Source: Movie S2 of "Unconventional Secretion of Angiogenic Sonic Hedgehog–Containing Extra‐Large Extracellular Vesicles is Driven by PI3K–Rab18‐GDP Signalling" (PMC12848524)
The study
The authors examine how cultured human mesenchymal stem cells and mouse fibroblasts release large extracellular vesicles (over 600 nm) carrying the signalling protein sonic hedgehog (SHH), and whether the small GTPase Rab18 and its nucleotide state play a part.

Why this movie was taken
To compare two Rab18 mutants. NIH3T3 mouse fibroblasts were co-transduced with SHHN-tagRFP (the SHH N-terminal fragment, red fluorescent) and an EGFP-tagged Rab18 mutant. Left panel: Rab18-S22N, a mimic of the GDP-bound form. Right panel: Rab18-Q67L, a mimic of the GTP-bound form. Only the red channel is shown, in greyscale, so white signal reports SHHN-tagRFP; Rab18 itself is not shown. Live spinning disk confocal microscopy of cells and the surrounding culture medium; 20 frames spanning 100 s, about 5 s apart. No clock is printed. Scale bar 50 µm. The movie legend does not explain the white arrows; in the related figure, open arrows mark transduced cells.

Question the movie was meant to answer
Where is the SHH signal, how does it behave over time, and does this differ between the two Rab18 mutants?

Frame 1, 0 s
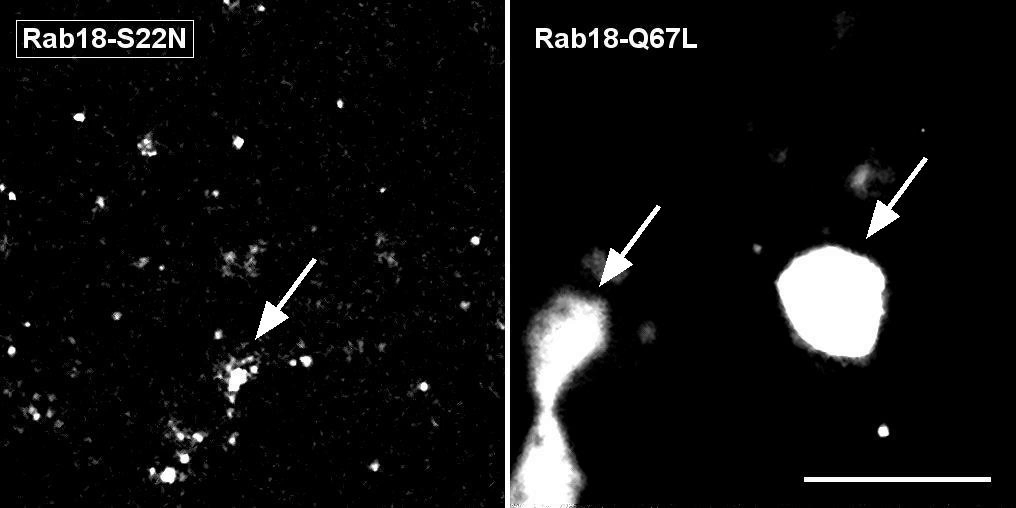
Fibroblasts here make SHHN-tagRFP, the signalling fragment of sonic hedgehog, which normally passes through the secretory pathway and can leave the cell as soluble protein or on vesicles. Rab18 is a membrane switch. In other work, active Rab18 gathers on lipid droplets and recruits tethering factors and SNAREs at their contacts with the ER (PMC10641524), and Rab18 also binds some secretory granules, while the GDP-bound form is largely inactive. The two mutants bias that switch in opposite directions, so the experiment asks whether Rab18's state decides if SHH stays in the cell or is exported on large vesicles.

At the outset the two conditions already differ. With S22N, SHHN lies in many separate puncta and loose clusters across the field, most of them far from the arrowed, probably transduced cell, which itself shows only a granular patch rather than a filled body. Isolated puncta measure roughly 1–3 µm, compatible with large vesicles in the medium, though saturation inflates their size and some could sit in or on unlabelled cells. With Q67L, SHHN fills whole cell bodies, one about 30 µm across and others joined by a neck about 4 µm wide, with few sharp puncta outside. Several much dimmer SHHN patches, about 3–12 µm across, also lie near these cells and could be weakly expressing or out-of-focus cells, or SHHN they have taken up. The pattern suggests retention, but the grainier S22N background hints at different display scaling, and the two focal planes may cut the cells at different heights, so brightness cannot be compared. Motion should help separate free vesicles from cell-bound ones.

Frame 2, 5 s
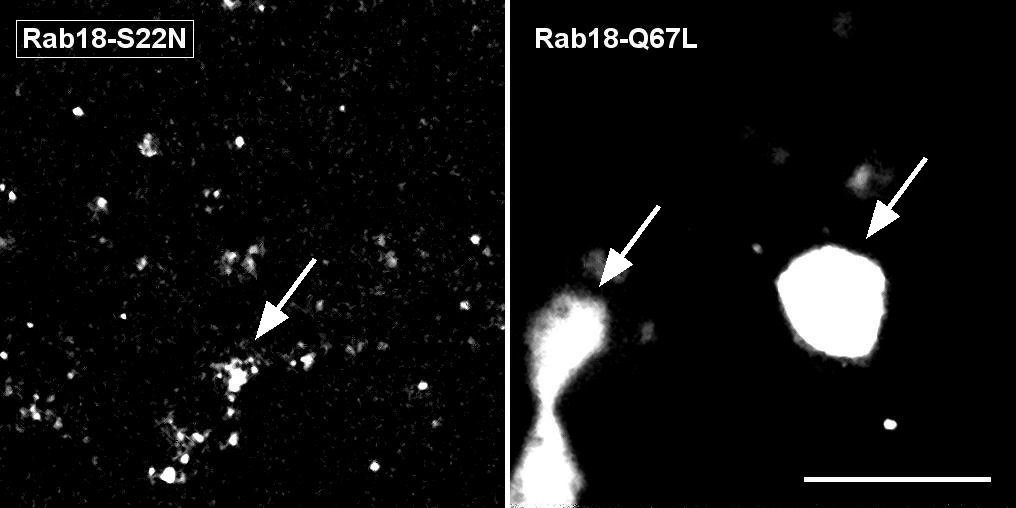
Some SHHN puncta in the S22N culture behave like freely suspended particles, while others are held in place. A few well-isolated ones shift by roughly 1.5–2.5 µm in 5 s in differing directions. That rules out stage drift or a fast common flow, although a slow current beneath the random motion would not show in one interval. Several others barely move, including most of those at the arrowed cell, and are probably inside cells, on their surface or stuck to the dish. The steps fit Brownian motion of micrometre-sized vesicles in medium, but motor-driven transport could cover this distance too, so one interval cannot settle it. Puncta that vanish, such as one just beside the arrowed cell, could simply have left the thin confocal plane.

The Q67L cell bodies keep their outlines, and nothing visibly buds from them. The dim SHHN patches near them also stay put. The bright punctum near the large cell moves about 2.5 µm, however, so this culture also has at least one mobile SHHN particle. If it is extracellular, Q67L reduces release rather than abolishing it.

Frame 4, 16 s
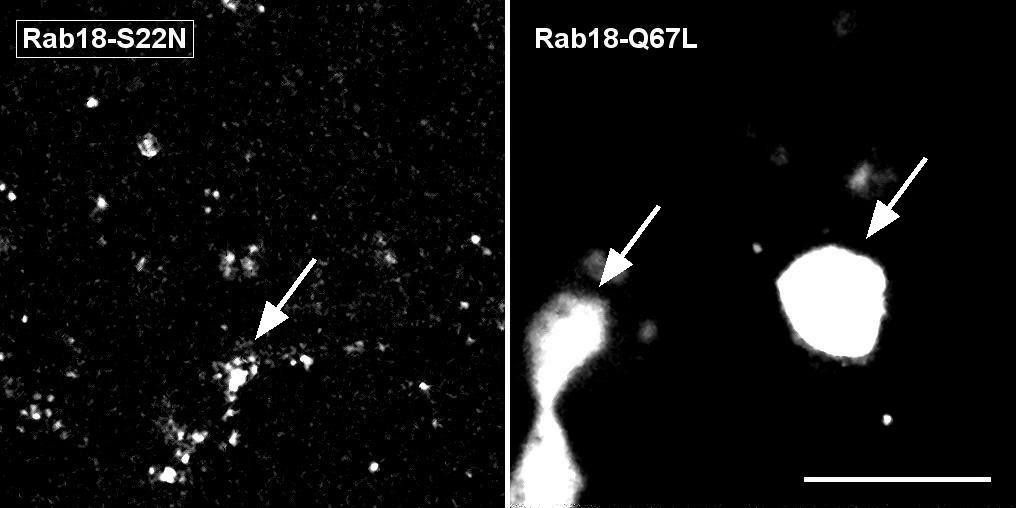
The untethered SHHN carriers keep wandering while the cell-associated pool stays put, which strengthens the case for free vesicles in the S22N medium. One isolated punctum drifts only about 1 µm, then jumps about 3.5 µm over the next 5 s. Such uneven steps fit a vesicle one to a few micrometres across diffusing in watery medium, though two steps cannot exclude transport. The punctum beside the arrowed cell, lost at 5 s, is probably back at 11 s about 2.5 µm from where it began, and dims again by 16 s. Another holds its place to within about 1 µm, then dims to a trace roughly 3 µm away, as expected if vesicles also move through the focal plane; none of these losses need mean bursting or uptake.

By contrast, a triplet of puncta, a granular cluster about 5 µm across and most SHHN at the arrowed cell hold position. The cluster's inner pattern shifts and looks ring-like at 16 s, but the grain flickers too much to call it a membrane-bound compartment.

With Q67L, the filled cell bodies neither bud nor lose SHHN visibly. Their bright neighbouring punctum moves another 1.5 µm or so, while a smaller one near the large cell stays fixed.

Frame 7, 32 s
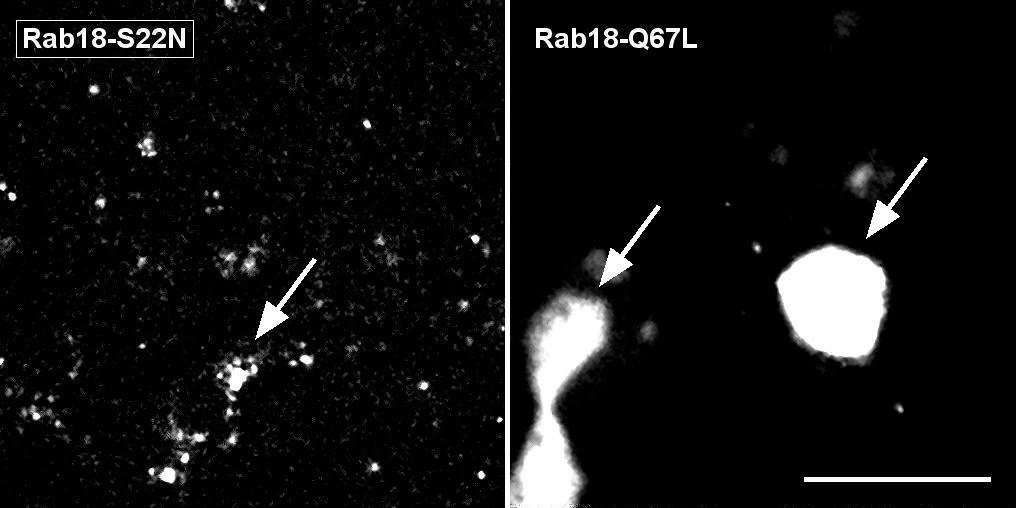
The free SHHN carriers move in depth as well as sideways, which best explains why puncta come and go. In the S22N culture, an isolated punctum fades at 26 s, then returns by 32 s about 3.5 µm from its 16 s position. Another that was followed to 11 s and then lost is probably the one that stands in open field at 21 s, some 5 µm further on, and then moves about 1.5 and 2 µm. No SHHN-rich cell lies beside it, so it drifted back into focus rather than being released there. The arrowed cell's granules and the nearby clusters stay anchored. The ring-like cluster becomes speckled again, so a stable membrane outline remains unsupported.

Q67L also leaves some SHHN mobile. Its bright punctum dims and partly recovers as it moves about 4 µm, and two small, faint puncta appear at 26 s in the space between the filled cells, roughly 10 and 15 µm from the large one. At 32 s one has moved about 5 µm and the other is barely detectable. They look near 1 µm across, so they could be smaller vesicles, but their origin is not visible. The filled cell bodies neither bud nor dim. The contrast therefore still looks like less SHHN outside cells, not none.

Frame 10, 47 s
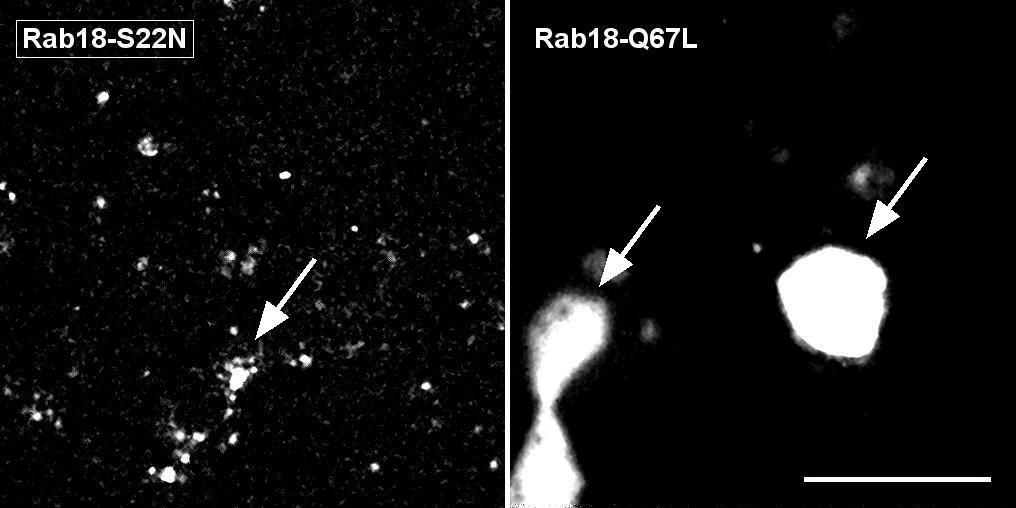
The S22N medium keeps exchanging SHHN particles with the focal plane, while the anchored pool barely changes. A bright punctum turns up in open field at 37 s, away from any SHHN-rich cell, then moves about 1 µm and next about 4 µm. Such unequal steps are ordinary for a micrometre-scale vesicle diffusing in medium. The isolated punctum near the ring-like cluster is only a trace at 37 s and bright again by 42 s, and another, which barely moved, fades at 42 s. One left of focus at 37 s is bright at 42 s and keeps much the same heading it had since 26 s, so a slow current may be adding to the random motion. At 47 s a punctum appears about 5 µm beyond the arrowed cell's granules. Release is possible there, but no budding or track links it to the cell. A similar punctum drifted in and out of focus within about 3 µm of this spot earlier, so its return is likelier.

With Q67L, the bright mobile punctum dims at 37 s and is lost by 42 s, when a faint one lies about 10 µm away, too far to be confidently the same. The two small puncta between the filled cells are still detectable at 37 s, then both leave view by 47 s. The fixed punctum stays and the cells neither bud nor dim, so these losses probably reflect defocus and leave the few-particles contrast intact.

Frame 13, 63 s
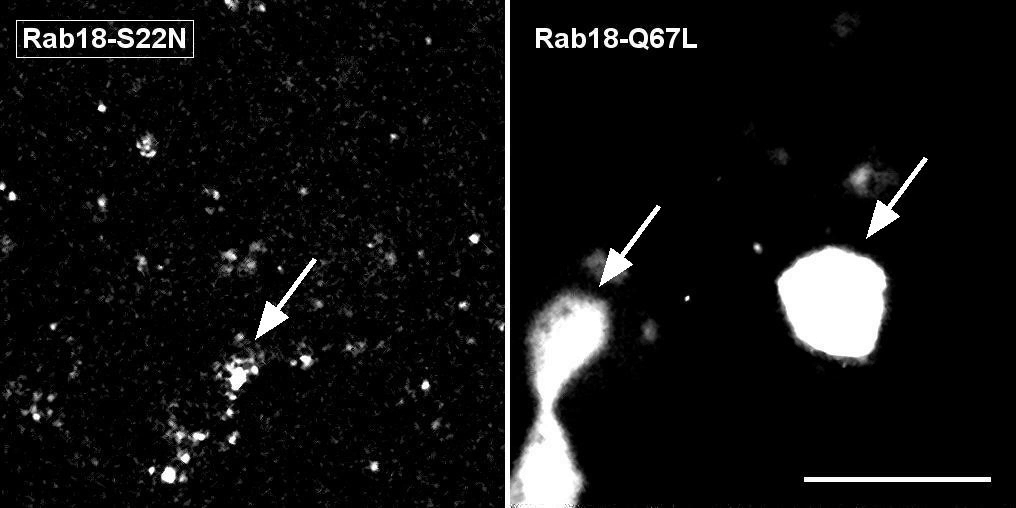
The S22N culture still holds two SHHN pools, one suspended in the medium and one anchored. The clearest free punctum moves about 5 µm by 53 s, then 3 µm, then 1.5–2 µm, dimming as it goes. That sequence fits a suspended vesicle slipping out of focus better than abrupt bursting. The longer tracks now show something single steps could not: free puncta in different parts of the field have on average shifted toward the same side, while the anchored ones have not moved. A slow current in the medium carrying diffusing vesicles explains this better than motors inside separate cells, which strengthens the extracellular reading. The isolated punctum by the granular cluster moves about 2.5 µm, then nearly halts. The punctum just beyond the arrowed cell fluctuates in brightness and shifts only about 2.5 µm in all by 63 s, which leaves loose attachment or slow free movement open and gives no sign of release.

With Q67L, a small, sharp SHHN punctum appears by 58 s between the filled cells, roughly 20 µm from either, and then moves about 1 µm. It may be the one seen about 9 µm away at 42 s. A second small one, also last seen earlier, is back from 53 s and takes steps of 2–4 µm. The cells neither bud nor dim, so the contrast remains few external particles versus many.

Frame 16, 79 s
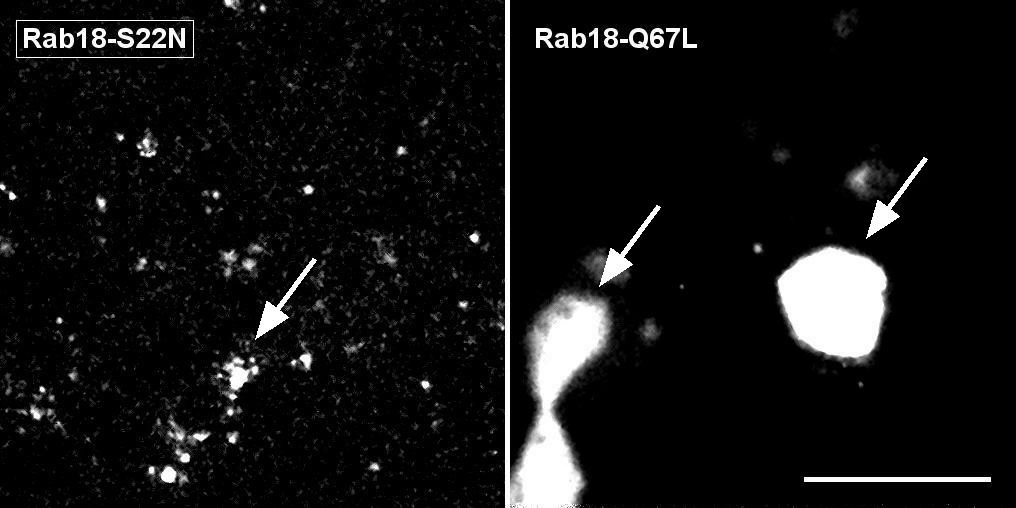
The S22N medium still holds suspended SHHN vesicles, and the punctum just beyond the arrowed cell now looks like one of them. It sharpens at 68 s after a step of about 2 µm, having moved some 5 µm since 47 s in the direction shared by the other free puncta, and is largely lost by 74 s while the cell's granules stay put. Loss of focus is likeliest; uptake is possible, but no track leads into the cell. The isolated punctum that had nearly halted starts moving again. It dims and blurs at 68 s, then sharpens as it takes steps of about 4.5 and 2.5 µm, ending 7–8 µm from the centre of the granular cluster at 79 s, so its pause was probably chance rather than tethering. Two others brighten in open field by 68 s after steps of about 2 µm, then one almost stops while the other keeps moving.

With Q67L, the small punctum between the cells moves 2–5 µm per interval, as expected for a free particle, and the second small one covers 4–5.5 µm per interval before it is lost at 79 s. Another faint one appears by 74 s roughly 6 µm from the large cell, but no budding precedes it, so its origin is unknown. The filled cells remain unchanged, and external SHHN stays sparse.

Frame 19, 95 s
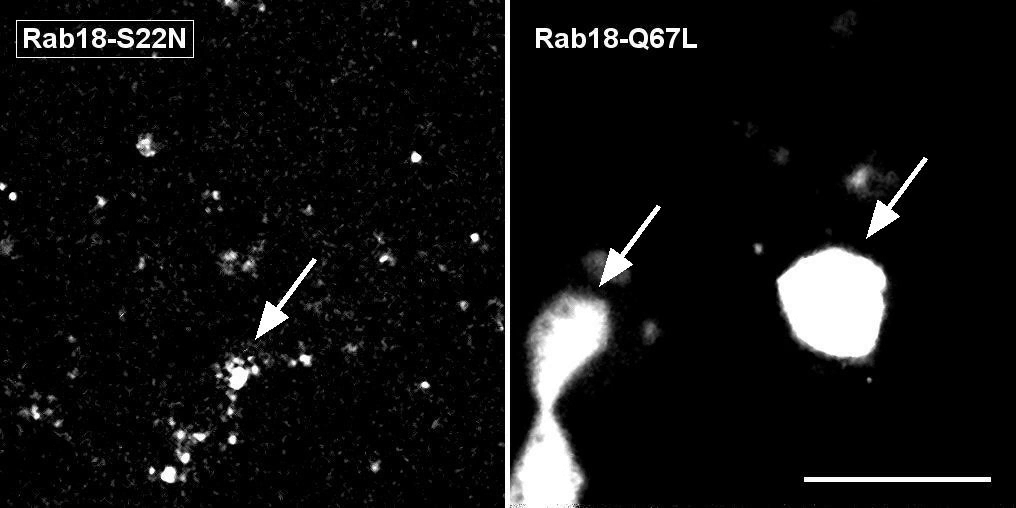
The S22N medium still exchanges free SHHN vesicles with the focal plane while the anchored pool holds still. One bright punctum takes two steps of about 2 µm in much the same direction, then fades by 95 s after a smaller step. Another barely moves until 84 s, then takes two steps of roughly 2 µm the same way. These headings match the net displacement of free puncta elsewhere in the field, so a slow current of roughly 0.2 µm/s probably carries vesicles that also diffuse. The isolated punctum that had come near the granular cluster is out of view from 84 s. The cluster does not visibly grow or brighten, so neither fusion nor capture is supported. Others are visible only briefly in open field, including one at 89 s nearly 20 µm from the arrowed cell's granules, again without a track from the cell.

With Q67L, the small punctum between the cells dims by 84 s and is lost by 89 s, probably through defocus. The faint one near the large cell comes from about 6 to about 4 µm of its edge by 89 s, then moves back by 95 s, so it neither docks nor visibly separates from the cell. The filled cells remain unchanged. The localisation contrast therefore lasts, but with no release captured, it probably reflects export before filming and cannot give a release rate.

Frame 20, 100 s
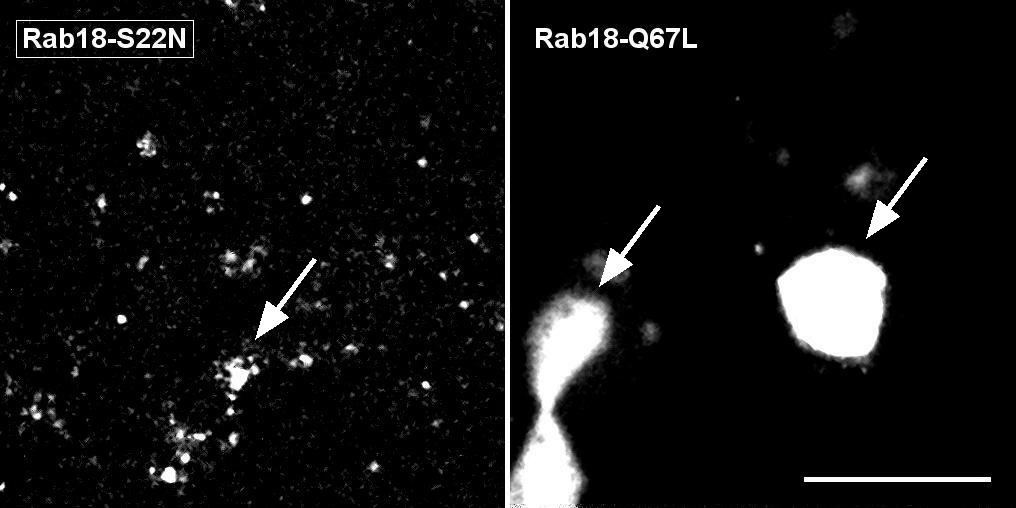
The S22N medium still shows mobile SHHN vesicles in the focal plane at the end of the movie. Two puncta become bright in open field, one after a step of about 2.5 µm from a faint position and the other roughly 1 µm from a faint speck, so both probably came back into focus rather than being released there. Another moves about 2 µm along its earlier heading, while the arrowed cell's granules and neighbouring clusters stay anchored.

With Q67L, the filled cells still hold their SHHN and shed nothing visible. The faint punctum beside the large cell has moved nearly 3 µm and now lies about 3 µm from the cell edge. The few mobile particles in this culture have also tended to travel one common way, and this step follows it, so passive drift explains the approach and uptake cannot be claimed.

Over 100 s, the movie supports abundant SHHN puncta outside the labelled cell with S22N, only a minority of them moving freely, and mostly cell-held SHHN with Q67L. GDP-like Rab18 may favour export, but differences in expression, cell health, focal height or display scaling could contribute, and no release was seen.

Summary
SHHN-tagRFP reports where cells keep or send the SHH signalling fragment, while the unseen Rab18 mutants bias a membrane switch toward its GDP-like (S22N) or GTP-like (Q67L) state. From 0 s, the S22N culture carries SHHN as scattered puncta, and its arrowed cell shows only granules. Q67L cells hold SHHN throughout their bodies, with few sharp puncta and several dim, fixed patches outside.

Over 100 s the S22N puncta form two pools. Roughly one in seven at any moment is clearly mobile, taking uneven steps of up to about 5 µm per interval and coming and going in open field (47, 79 and 100 s). Their random motion rides on a slow shared drift of about 0.2 µm/s across the field, while the others, including the arrowed cell's granules, do not move. Vesicles diffusing in a gently moving medium explain this; motors in separate cells would not share a direction. The anchored puncta may be inside cells, on their surface or stuck to the dish.

The Q67L cells keep their shape and visible SHHN. One bright mobile punctum nearby is lost by 42 s, and a few small ones come and go from 26 s to 100 s, usually one or two at a time and also sharing a net direction. Neither culture shows a traceable release or uptake event.

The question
The movie answers this partly. Localisation is clear: SHHN is mostly in scattered puncta with S22N and mostly cell-held with Q67L (0 s, maintained at 100 s). Behaviour is fairly clear: comparing 0, 16, 47 and 79 s separates moving from anchored puncta, and the shared drift makes the moving ones very probably extracellular. Q67L does not abolish mobile SHHN (0, 16, 79 s). The excess with S22N is greatest among anchored puncta, whose location is unknown.

That Rab18's state causes the difference is not established. There is one field per mutant, Rab18 and cell borders are unseen, and expression, cell health, focal height or display scaling may differ. The authors' legend attributes it to enhanced vesicle secretion with Rab18-GDP. A 3D view from the same study shows SHH ringed round the nucleus with S22N but spread through a Q67L cell, which supports a difference inside the cell without showing export. Release probably preceded filming, so no rate can be given.

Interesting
First, most S22N puncta stay fixed, many far from the arrowed cell, and the granules near it form short chains. SHHN vesicles may be captured by neighbouring cells, or lie along unlabelled processes or a trail left on the dish. Immobility while free puncta drift past is certain, its cause is not. A membrane dye, an SHH-binding block and a cell-free dish control would separate these.

Second, the Q67L cells look compact, and two bodies share a narrow neck throughout. They could be dividing, poorly spread or stressed by retained SHHN. The Q67L cell in the study's 3D view is broad and flat, so rounding is not an inevitable result of the mutant. Saturation hides their interior, so confidence is low. Brightfield, DNA and viability stains, with Q67L lacking SHHN as control, would test this.

Third, Rab18 may affect vesicle size as well as number, but the evidence is mixed. Most mobile Q67L puncta look near 1 µm across (26, 79 s), yet the bright one at 0 s is 2–3 µm, as large as the S22N ones. After removing drift, the S22N wandering is slower than expected for 1 µm spheres in watery medium and nearer that of bodies 2–4 µm across. Saturation, focus, selection of easily followed puncta and unknown viscosity weaken both estimates. Particle tracking with matched settings, plus sizing of collected medium, would test it.

